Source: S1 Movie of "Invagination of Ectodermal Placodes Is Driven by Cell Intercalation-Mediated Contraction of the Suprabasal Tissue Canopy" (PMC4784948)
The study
The authors ask what physical forces shape tooth placodes, local thickenings of the epithelium that sink into the underlying mesenchyme. They use dissection, fine cuts and live imaging of embryonic mouse molar tooth primordia, mostly around E12.5.

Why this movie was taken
To look at the epithelium without its mesenchyme. Tooth epithelium was microdissected from the mesenchyme with fine needles, keeping the basal lamina intact, and cultured separately. Left panel: an explant left to itself. Right panel: according to the caption, an explant stretched by hand and released. The images are greyscale with no fluorescent marker described; strain and exact stage are not given for these explants. One frame every 5 s; the printed clock (mm:ss) runs from 00:00 to 04:05 in both panels. No scale bar. The file was matched by its order and timing; no label in the frames names the panels, and it is unsure how clearly the handling shows in the right one.

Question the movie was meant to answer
Does the shape of the epithelium change or stay the same once it is separated from the mesenchyme, and how does it respond to being stretched and released?

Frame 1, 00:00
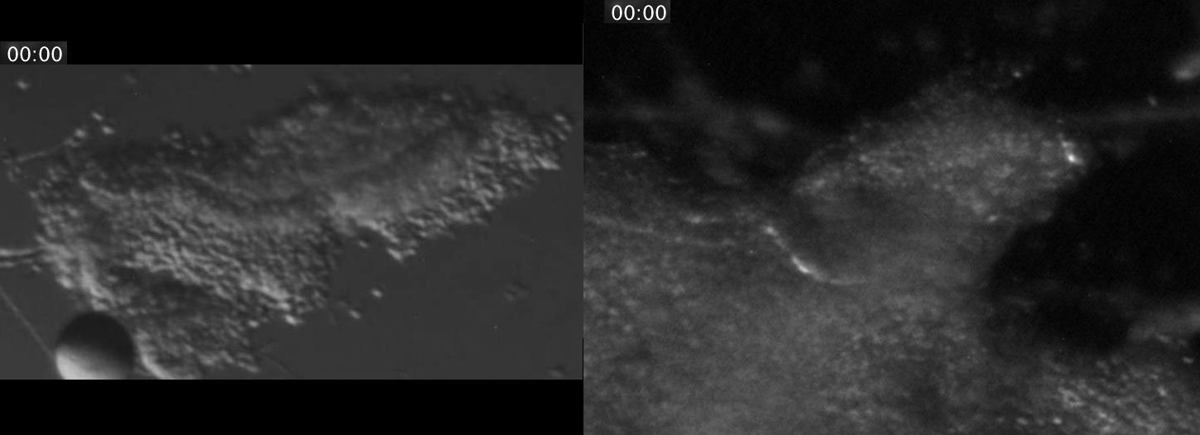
The tissue here is embryonic molar epithelium without its mesenchyme, so whatever shape it now holds must come from its own cells and the basal lamina left on it. In a tooth placode, basal cells sit on that lamina beneath layers of suprabasal cells. Cadherin junctions couple the cells and link to actomyosin, which can put the sheet under tension. Normally the thickened epithelium bends into the mesenchyme, which could push on it, resist it or simply hold it in place.

The undisturbed explant still has relief: a curved fold or ridge runs along it, bordered by smoother tissue and by a cobbled surface of rounded cells. A few loose cells at its ragged margin probably came free during dissection. The second explant has a lobe projecting from a broader sheet, with a sharp bright edge near their junction, perhaps a fold; no needle is identifiable, so I cannot tell whether it is being stretched.

One frame cannot separate stored tension from a shape at rest. If mesenchyme was holding the epithelium bent, the free explant should unfold; if the bend is built in, it should persist. After stretching, quick recoil would indicate elasticity, while lasting deformation would suggest flow, rearrangement or damage. Four minutes is too short for growth or division to contribute much.

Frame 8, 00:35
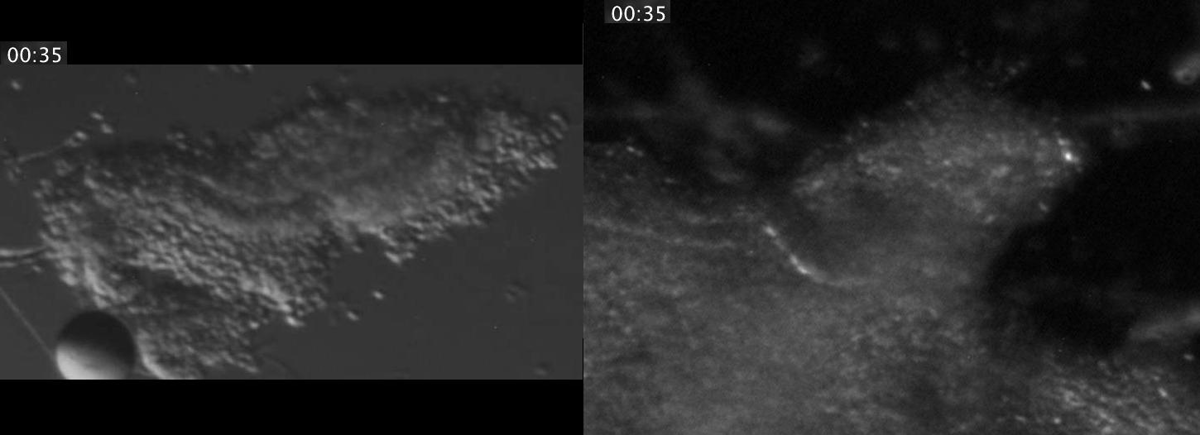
The undisturbed epithelium is shortening and bowing further rather than resting. Over these 35 seconds its two ends draw together by about 1.5% of its length, while fibres and most loose debris beside it stay put to within a pixel or two. The middle, where the curved ridge lies, shifts the other way, so the ridge persists and the explant's bow deepens slightly. It is therefore not springing open without its mesenchyme. Tension carried through junctions, probably from actomyosin, could pull it tighter, and so could elastic relaxation of stress that the mesenchyme had held in check. A slow tilt toward the viewer could mimic part of the shortening. Any faster change set off by the dissection could have finished before recording began.

The second epithelium can be judged only in the last ten seconds, because its picture is a held image until 00:25. After that the tip of its lobe moves inward by about 1% of the lobe's length, while the fibres outside hardly move. There is no abrupt stretch or recoil, so its elasticity is still untested.

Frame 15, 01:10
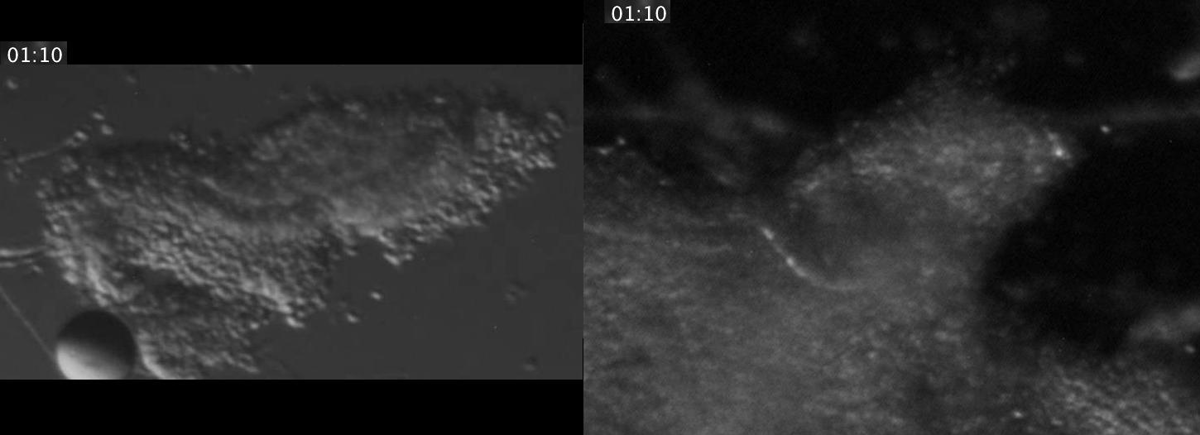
Both epithelia keep shortening slowly. In the second explant, the lobe's tip retreats another 3% or so of the lobe's length toward the main sheet over these 35 seconds. Fibres lying outside the tissue do not move, so this is not drift of the preparation. The middle and inner parts of the lobe move less than the tip and the base edge least, so the lobe is both swinging slightly away from the notch and drawing in along its length, by about 1 to 2%.

There is no jump, so this is not a fast elastic snap-back. A gradual draw-in fits viscoelastic relaxation, or cells contracting through actomyosin coupled at their junctions; out-of-plane tilting could contribute too.

The undisturbed explant's ends also come closer, by about 1% more, beside debris that stays nearly still, and its middle bows a little further. Two separate explants drawing in at similar rates makes residual or active tension in the epithelium more likely than chance tilting. The curved ridge persists, though with softer relief, possibly from slight flattening or focus change. The epithelium is not unfolding.

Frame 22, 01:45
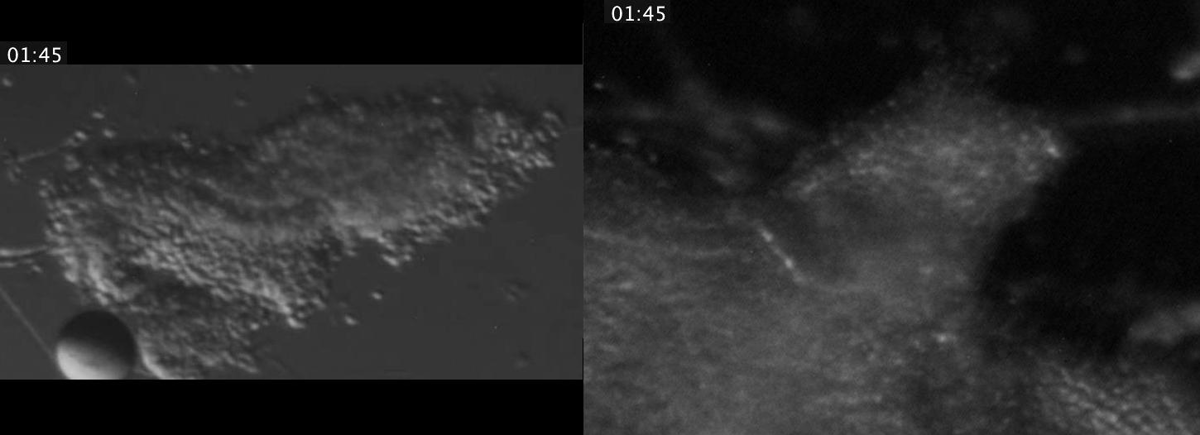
The second epithelium is still drawing in as a coherent piece, with its cells holding their neighbours. The tip of the lobe moves toward the main sheet about twice as far as points in its middle and near its inner end, and nearly three times as far as the base edge. So the lobe really is getting shorter in view, by a further 1 to 1.5%, besides swinging slightly. The fibres outside stay still and the pace falls only a little, from about 1.4 to 1.1 pixels per frame.

The sharp edge at the lobe's base also changes: its curved lower part fades, leaving a short, straighter line. If this is a fold, it may be opening or rolling as the lobe settles over it, which would suit slow relaxation of tissue that was bent or stretched earlier. A focus change could also erase that part. No pull or rapid recoil is visible.

The undisturbed explant shortens by nearly another 1%, more slowly than at the start, and its middle bows a little further while the ridge stays. Tension within the epithelium, passive or active, therefore remains a live explanation there.

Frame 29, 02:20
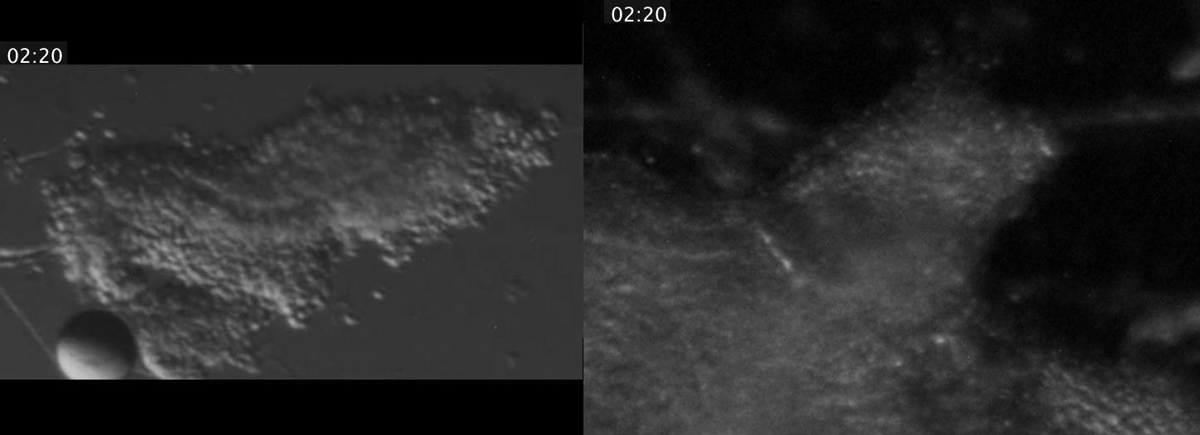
The second epithelium is still drawing in slowly, and its free margin is changing shape slightly. Between the tip of the lobe and the main sheet, the margin settles into a rounder notch, while a small shoulder of cells just below the tip becomes more distinct. Contractile tension shared between neighbouring cells could draw the margin in this way, but so could the lobe bending or rolling, and a sharper focus on the edge would exaggerate it.

The tip creeps inward again, about twice as far as points near the base, while fibres outside the tissue stay still. The lobe is thus about another 1% shorter in view, and the preparation as a whole is not drifting. The straight remnant of the presumed fold nearly holds its place, so the opening suggested earlier has not clearly continued. There is still no pull or recoil.

The undisturbed explant is now about 4% shorter end to end than at the start, and its middle has bowed further between the ends. Fine lines along its ridge stand out differently, perhaps from focus or a slight tilt. After more than two minutes the epithelium has tightened its bend slightly instead of unfolding.

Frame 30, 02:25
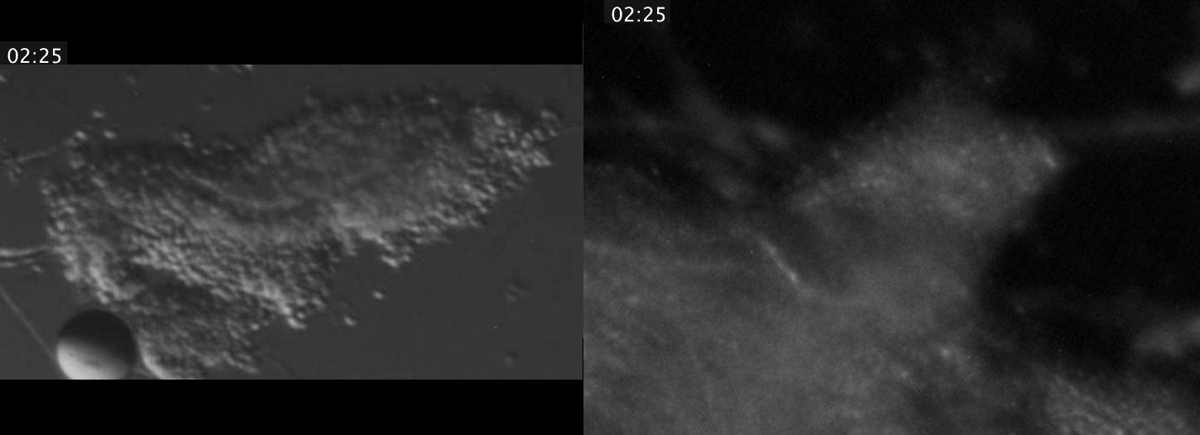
Neither epithelium visibly changes shape in these five seconds. In the second explant, bright points at the lobe's tip, middle and base, and the sharp edge beside it, jump by nearly the same distance in the same direction. The fibres and specks lying free outside the tissue move with them. Cells pulling on their neighbours, or a stretched sheet recoiling, would change the spacing between these points, and it stays almost constant. The whole preparation was therefore most likely nudged or its stage shifted, and focus changed with it, which probably accounts for the softer lobe and smoother-looking fold. This could be the start of handling, but no needle or stretch is visible.

The contrast with the slow draw-in before is useful: then the fibres stayed still while the lobe moved, so that creep was a change in the tissue and not this kind of shift. The undisturbed explant continues its slow shortening, too slow to see in five seconds, and keeps its bend.

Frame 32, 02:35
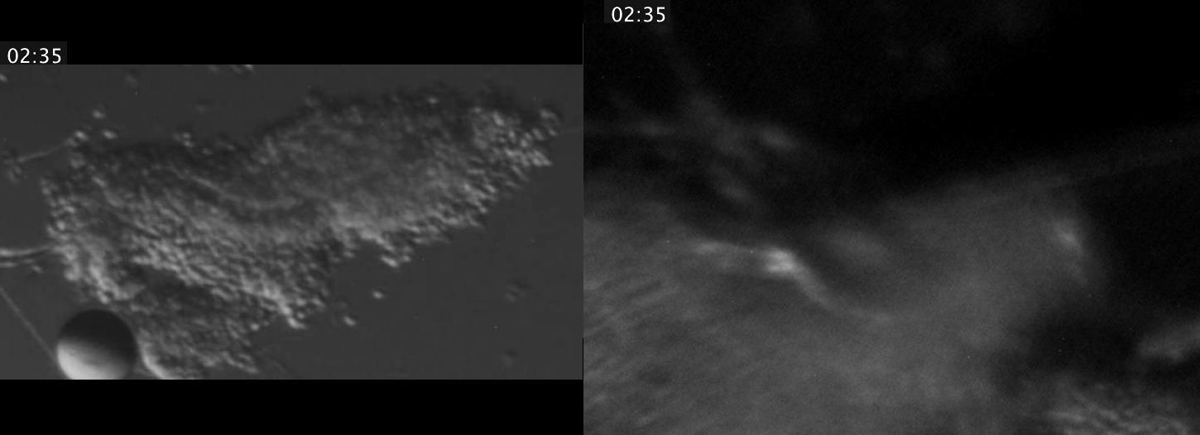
The second epithelium is now being deformed, almost certainly by an instrument held by hand. Its lobe swings down toward the notch beside it and partly fills it within about five seconds; the tip travels about a quarter of the lobe's length, while fibres and neighbouring tissue outside hardly move. A stage shift would carry everything together, and cell rearrangement or growth is far too slow. Along the lobe's far side, the medium suddenly goes dark in a long wedge with a straight lower border, which is probably the out-of-focus instrument blocking the light. The streaks running through the sheet just before the swing could be motion blur; they do not show cells elongating.

The base edge stays near its old place and the distance from it to the tip does not increase, so in this view the lobe is bending or tilting, not lengthening. The thin edge at the base becomes a broader, brighter ridge, as if the sheet were folding there; defocus exaggerates this. The sheet stays continuous, so junctions and basal lamina probably carry the load. True stretch remains unproven.

The shared shift at 02:25, which continued to 02:30, probably came from the dish being touched as handling began. The undisturbed explant keeps its bend.

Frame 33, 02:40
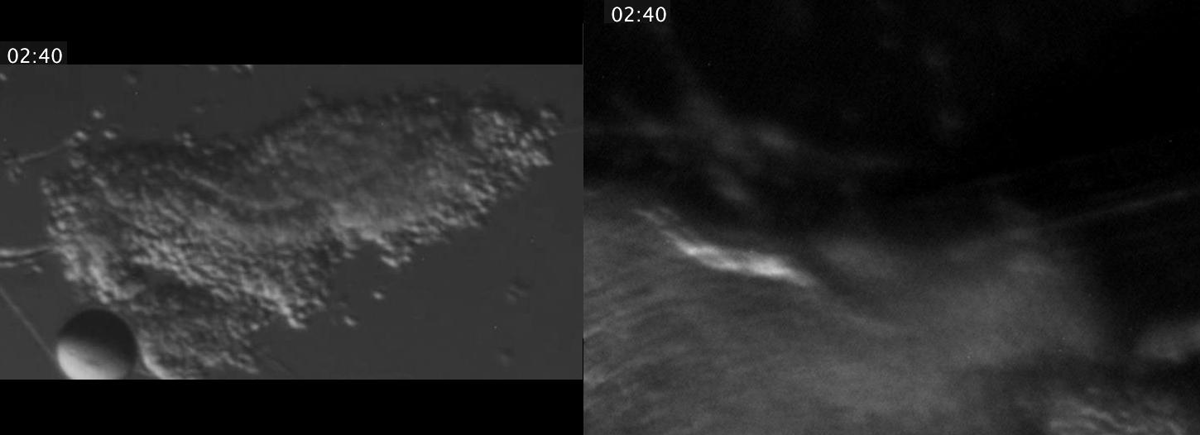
The second epithelium is still being pushed or pulled rather than recoiling. The upper margin of its lobe drops further, the way it was already moving, and the lobe fills more of the notch beneath it. The dark wedge in the medium has advanced with it, and thin, nearly parallel straight lines run along its border to the lobe. Together they most likely mark the instrument, out of focus, resting on or against the tissue, although a fibre dragged along could add one of the lines.

Strain seems to concentrate at the lobe's base, where the ridge has lengthened and straightened into a taut-looking bright line within five seconds, while tissue just outside stays put. That fits a sheet creasing or tightening there, with load passing through junctions and basal lamina, though tilt could brighten the edge too. Fine curved streaks remain in the main sheet while this line and the fibres outside are not smeared, so my motion-blur reading is less secure; they could be wrinkles or tension lines.

The tip is too defocused to follow, so extension cannot be measured. The undisturbed explant keeps its bend.

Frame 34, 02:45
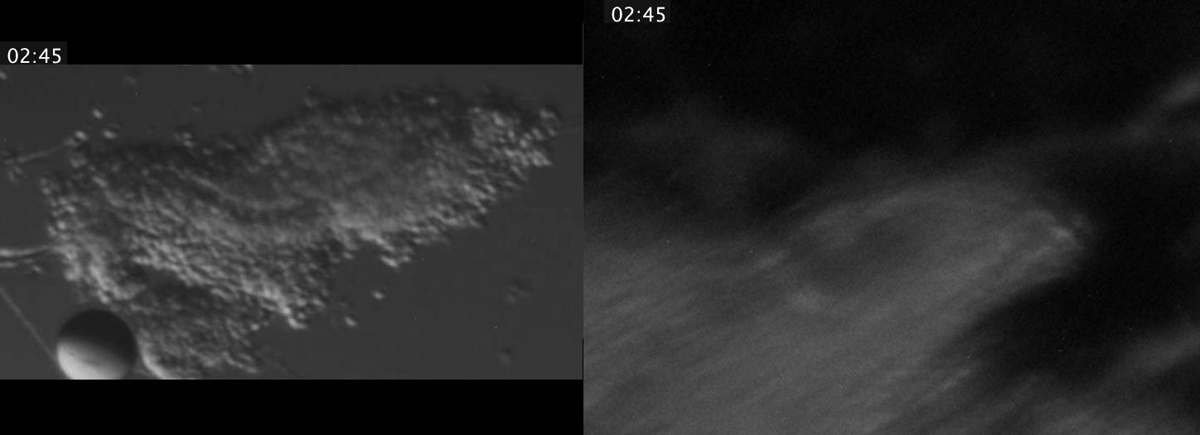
The second epithelium springs partway back within five seconds. The dark wedge beside the lobe has gone, so the instrument has probably just been withdrawn, and the lobe's upper margin has already recovered roughly 60% of its displacement. The notch beneath the lobe, partly filled at 02:40, is open again, and the lobe is a tapered tongue with bright points at its tip. Junctions and basal lamina probably still hold across it, since no tear is visible. The bright line at the base has gone, leaving a faint curved outline around a darker hollow. That suggests a temporary crease that has opened or rolled, although defocus could also hide it.

This timing fits elastic recoil after release, but the moment of release falls between frames, and the instrument could have drawn the lobe part of the way as it left. Streaks run along the lobe as though it were drawn out, but structures outside it are smeared in the same direction, so much of this is motion blur, and lengthening is unproven. If the epithelium keeps recovering once this motion stops, recoil becomes more likely.

The undisturbed explant keeps its bend.

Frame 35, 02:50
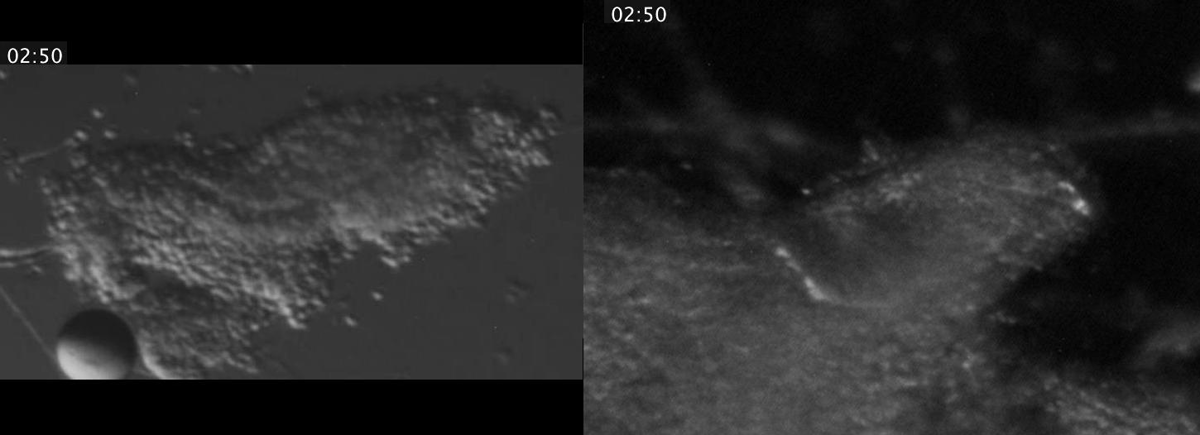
The second epithelium has recovered much of its shape, but not all of it. Its lobe is a blunt tongue above an open notch again, and the bright edge at its base is sharp once more and nearly where it was before handling, with the bright cluster still at the tip. About four fifths of the upper margin's displacement has been undone. The tip, however, still lies about 15% of the lobe's length from its 02:20 position, down toward the notch and slightly outward, so the lobe remains partly bent and perhaps a few percent longer in view. The smear across the whole field at 02:45 has gone, so that was motion blur; the curved streaks seen in the sheet under load have gone too, as either wrinkles or blur would. The base edge did not open or roll away, as I suggested at 02:45; it was probably only blurred or out of focus.

Most of the margin's return had already happened by 02:45. That speed fits elastic recoil, with intact junctions, the cells' cytoskeleton and the basal lamina probably storing the load, and leaves little time for neighbours to rearrange. No tear or instrument is visible, so the next test is whether the rest recovers unaided.

The undisturbed explant keeps its bend, slightly tighter than at the start.

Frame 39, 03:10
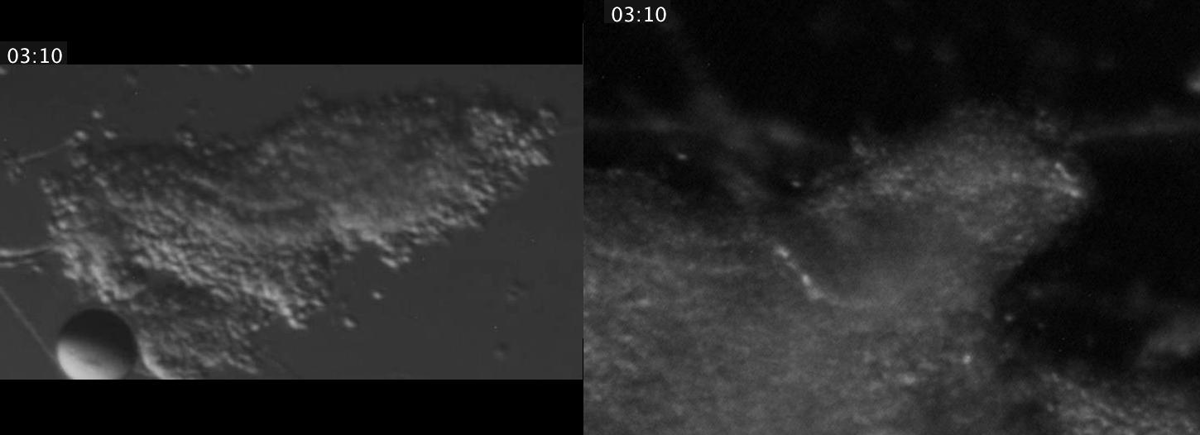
The second epithelium goes on recovering slowly: its lobe keeps swinging up and away from the notch, in smaller steps each time, the tip moving about 9, 6, 4 and then 3 pixels per frame. That leaves the tip roughly 7% of the lobe's length from its 02:20 position. The tip cluster rises and draws in slightly, but its distance from the base edge changes by no more than 1 to 2%, so the lobe is mostly unbending or rolling rather than shortening. The margin below it deepens into a rounded notch, resembling the one described before handling. The fainter tissue along the upper margin may be a surface rolling into view or blur.

A fast return followed by a decelerating one fits a viscoelastic sheet: the cytoskeleton and basal lamina probably supply the elastic recoil, while viscous drag within and between cells slows the rest. The smooth motion, with no needle visible, favours unaided recovery over pushing. Active contraction could add to it, but that is not distinguishable here.

The undisturbed explant keeps its bend and is still shortening very slowly.

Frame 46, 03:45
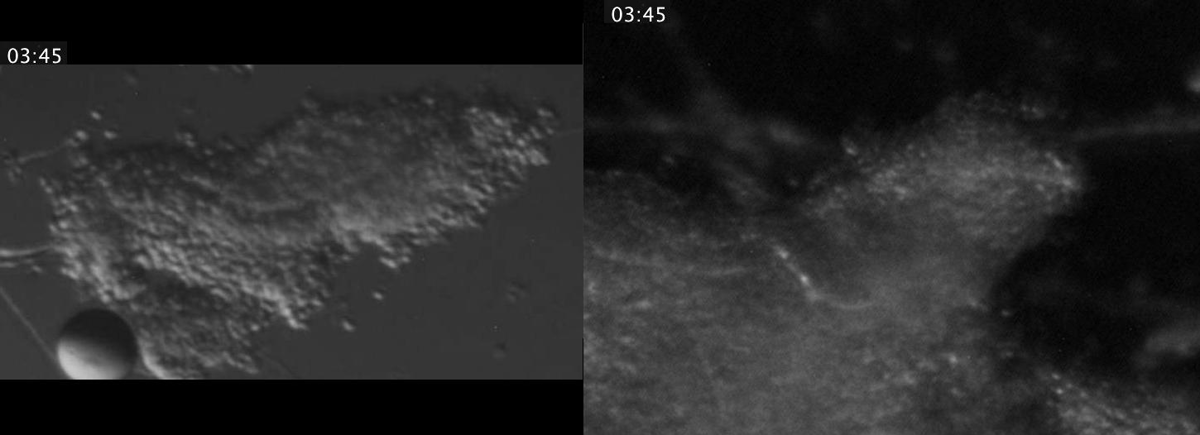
The second epithelium is still recovering, but slowly. Its lobe goes on swinging away from the notch and the tip draws in at about 2 pixels per frame, with little further slowing, up to 03:40; the picture at 03:45 is identical and adds nothing. This slow tail continues the viscoelastic recovery, with stored stress in the cytoskeleton and basal lamina spent against friction within and between cells and drag from the medium. It is also approaching the pace of the creep seen before handling, so the same slow draw-in of the tissue may now account for part of it.

The sharp base edge and the fibres outside hardly move, so drift of the preparation cannot explain it. Points at the tip and upper margin travel farther than those nearer the base, but the tip's distance from the base edge falls by only about 1% or less, so this is still mainly unbending. The lobe does not sag back toward its deformed position, and no needle is seen holding it, which favours unaided recovery. At 03:40 the tip is still about 4% of the lobe's length from its 02:20 position.

The undisturbed explant keeps its bend and is now about 5% shorter than at the start, so mesenchyme is not needed to hold that bend over minutes.

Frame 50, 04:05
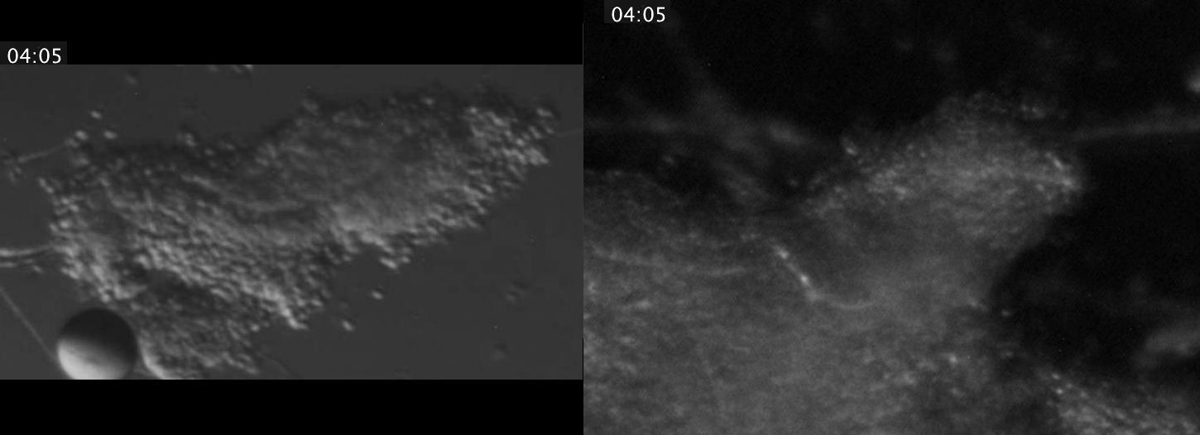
Only the undisturbed explant can be read in these last 20 seconds. The second explant's picture is a single held image from 03:40 onward, down to its finest grain and the blurred fibres outside, so its stillness is not tissue at rest. Its lobe was still creeping when the real images ended, and no plateau was recorded. The evidence for elasticity remains the rapid return by 02:45 to 02:50, just after the presumed instrument had left the field, followed by the slower recovery to 03:40.

The undisturbed explant keeps its curved ridge to the end and is still shortening, very slowly; its ends are now 5 to 6% closer than at 00:00 and its middle has bowed away from the line between them by about 3% of its length. Its surface relief varies slightly, probably with focus. Over four minutes without mesenchyme it does not unfold; its cells and basal lamina hold the bend and, in this view, tighten it a little. The movie cannot show whether actomyosin tension, cell shape or the lamina does most of that work, whether tilt adds to the change, or whether some unbending preceded recording.

